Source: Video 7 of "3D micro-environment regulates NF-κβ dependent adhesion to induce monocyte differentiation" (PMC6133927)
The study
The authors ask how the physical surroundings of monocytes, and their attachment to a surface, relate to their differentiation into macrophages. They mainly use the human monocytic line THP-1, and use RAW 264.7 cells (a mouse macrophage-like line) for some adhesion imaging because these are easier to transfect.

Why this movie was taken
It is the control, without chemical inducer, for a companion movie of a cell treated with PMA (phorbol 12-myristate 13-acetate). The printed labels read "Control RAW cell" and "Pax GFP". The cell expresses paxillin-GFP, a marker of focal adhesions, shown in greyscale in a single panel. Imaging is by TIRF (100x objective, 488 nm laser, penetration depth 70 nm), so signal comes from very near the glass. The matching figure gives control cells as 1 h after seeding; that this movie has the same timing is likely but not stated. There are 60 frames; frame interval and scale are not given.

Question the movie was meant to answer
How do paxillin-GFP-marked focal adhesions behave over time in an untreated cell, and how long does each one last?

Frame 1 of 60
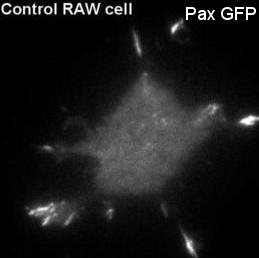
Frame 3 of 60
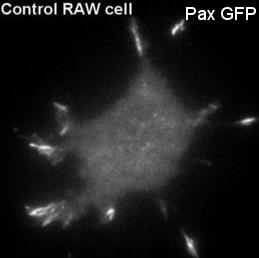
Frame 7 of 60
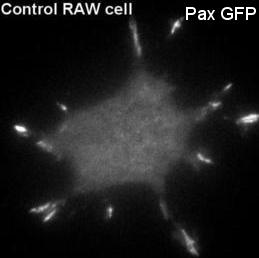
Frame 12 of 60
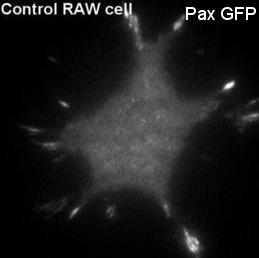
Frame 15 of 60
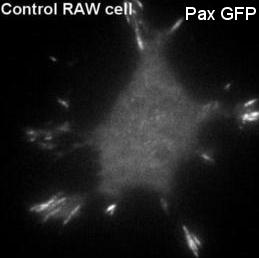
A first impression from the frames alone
Adhesions return to a fixed set of sites with nearly the same orientation. Seen: paxillin at most peripheral sites fades and returns in nearly the same place and angle, although the cell body changes outline. Frame 60 again has paxillin at most of the places used in earlier frames. Inference: something outlasts the paxillin signal, such as residual integrin scaffold, tethered membrane, or sticky spots on the glass, so the cell revisits sites instead of probing the glass at random. Simple alternatives are membrane rising out of the thin TIRF layer and settling again, or the cell's fixed geometry. The background does not predict this recurrence, and it changes what 'adhesion lifetime' means.

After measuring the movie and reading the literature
Macrophage-like cell reuses old gripping spots
In one untreated mouse macrophage-like cell, 53 of 78 new grip points lit up within five pixels of a spot used before (about 16 expected by chance), usually at nearly the same angle, while the other 25 were at new places; what makes the cell come back is not shown.

The question is whether an untreated RAW cell grips the glass at new places each time its edge moves, or goes back to old ones. In this one cell it goes back in 53 of 78 cases and uses new places in 25. Why it goes back cannot be decided: there is no integrin or membrane label, no image of bare glass and no second control cell.

The file first needed repair. Frame 59 is a copy of time 20, and file frame 20 joins the top of that image to the bottom of frame 60. Anyone using this movie for lifetimes should know this.

New adhesions, defined by five frames without any within 8 pixels, lay a median 1.75 pixels from an older site; displaced points gave 10.6. About 16 of 78 were expected within 5 pixels, and at most 25 in 2000 draws. The result holds without drift correction (52 of 77) and with drift fitted on the other half of the image (29 of 44 and 23 of 34). When a site had to be truly dark for four frames, 13 of 28 returned within 3 pixels, against 2.1 expected. Of 25 traced sites, 20 relit after a gap of at least three frames. Returning adhesions kept the old angle (6.9 degrees median) better than the cell's geometry predicts: 18.5 from radial and, in a subset, 16.1 from neighbours.

Positions are tighter relative to the glass than to the moving cell body, though 42 of 78 still match within 5 pixels in the cell's frame. Site traces are uncorrelated on average, so a whole-cell focus change is unlikely. Locally, paxillin often dims with the haze of thin cytoplasm, so edge withdrawal or lifting is involved.

One site suggested a tether, with paxillin lighting before the haze. Over ten sites this failed: paxillin came first in 7 of 24 onsets, together in 11, later in 6. Retraction fibres or an integrin scaffold remain my best guess at about 40%, with sticky glass and local lifting at about 20% each.

In the PMA cell the few returns favour old sites only weakly; one of the tests is within chance.

The paper's Fig. 4j control kymograph displays repeated bursts on nearly one line, while the text speaks of turnover. The nearest published case shows paxillin reloading onto a persistent integrin scaffold in C2C12 cells. What remains new is a counted macrophage-like example, and a caution that paxillin dwell time need not equal the life of an attachment.

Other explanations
1. Sticky or rough spots already on the glass: about 20%. For: fixed to the glass. Against: needs spots that also set the angle. Test needed: bare-glass image or second cell; not available.
2. The adhesion stays assembled and only its local height above the glass changes: about 20%. For: spot and haze change in the same frame in 11 of 24 onsets and 10 of 22 losses. Against: they are out of step in the remaining 13 and 12. Test needed: membrane or wide-field channel; not available. A whole-cell focus change is unlikely: site traces have mean pairwise correlation 0.01 (range -0.63 to 0.74) and the body centre fades only from 90 to 83; but individual sites correlate with body brightness from -0.61 to 0.67.
3. Detached footprint (membrane or matrix left on the glass): about 12%. For: known in MDCK cells (PMC8257581). Against: nothing specific; not separable here.
4. Fixed geometry of the cell's corners: about 5% as the whole cause. For: in the cell-centroid frame 42/78 still fall within 5 px. Against: tighter in the glass frame; tangential null 11.1 against 53; angle closer to the old adhesion than to radial or neighbours.
5. Detection flicker, drift fit or misplaced frames: about 3% for the main effect. The frame fault is real but corrected; recurrence survives without drift correction, with cross-fitted drift and with strict dark gaps.

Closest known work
PMC10920918 (opened; Nat Commun 2024) is nearest. In C2C12 cells focal adhesions lose paxillin while the alphaVbeta5 scaffold stays; on respreading over a retraction fibre still connected to the cell, or after mitosis, paxillin is deposited on the same scaffold. Same: paxillin leaves and returns at a place where integrin stayed. Differs: integrin is seen there and not here. Left as new here: only the count of repeated returns, with chance controls, in one macrophage-like cell over about an hour.

PMC8257581 (opened): MDCK cells leave fibronectin and laminin footprints that steer later paths. Same: substrate memory. Differs: whole-cell paths over hours to days.

PMC4167701 (opened): beta3-integrin filopodia adhesions mature with lamellipodium cycles. Same: adhesion at a cycling edge. Differs: no return after loss in the passages read; fibroblasts; cycles of about a minute.

PMC3136503 (not opened): TIRF tracking of paxillin and FAK in 3T3 cells; the abstract opening does not mention return.

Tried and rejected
- Spot-before-haze as evidence for a tether: looked convincing at (55,56) but fails over ten isolated sites, 7 first, 11 together, 6 after; losses 5, 10, 7. Withdrawn.
- A ten-frame clock: side diagonal near lag 10, but single-site autocorrelations are 0.22-0.37 at lags 8-11 and only at some sites.
- Frame 59 as evidence of late return: it belongs at time 20.
- Row-seam detector flagged every frame; row comparison settled the splice.
- Matching the Fig. 4j kymograph to a site: best score 0.55, not convincing.
- Gap 'ghost' as proof of a tether: too weak, contaminated at most sites.
- First PMA comparison included a blank frame; redone, where the effect is weak.

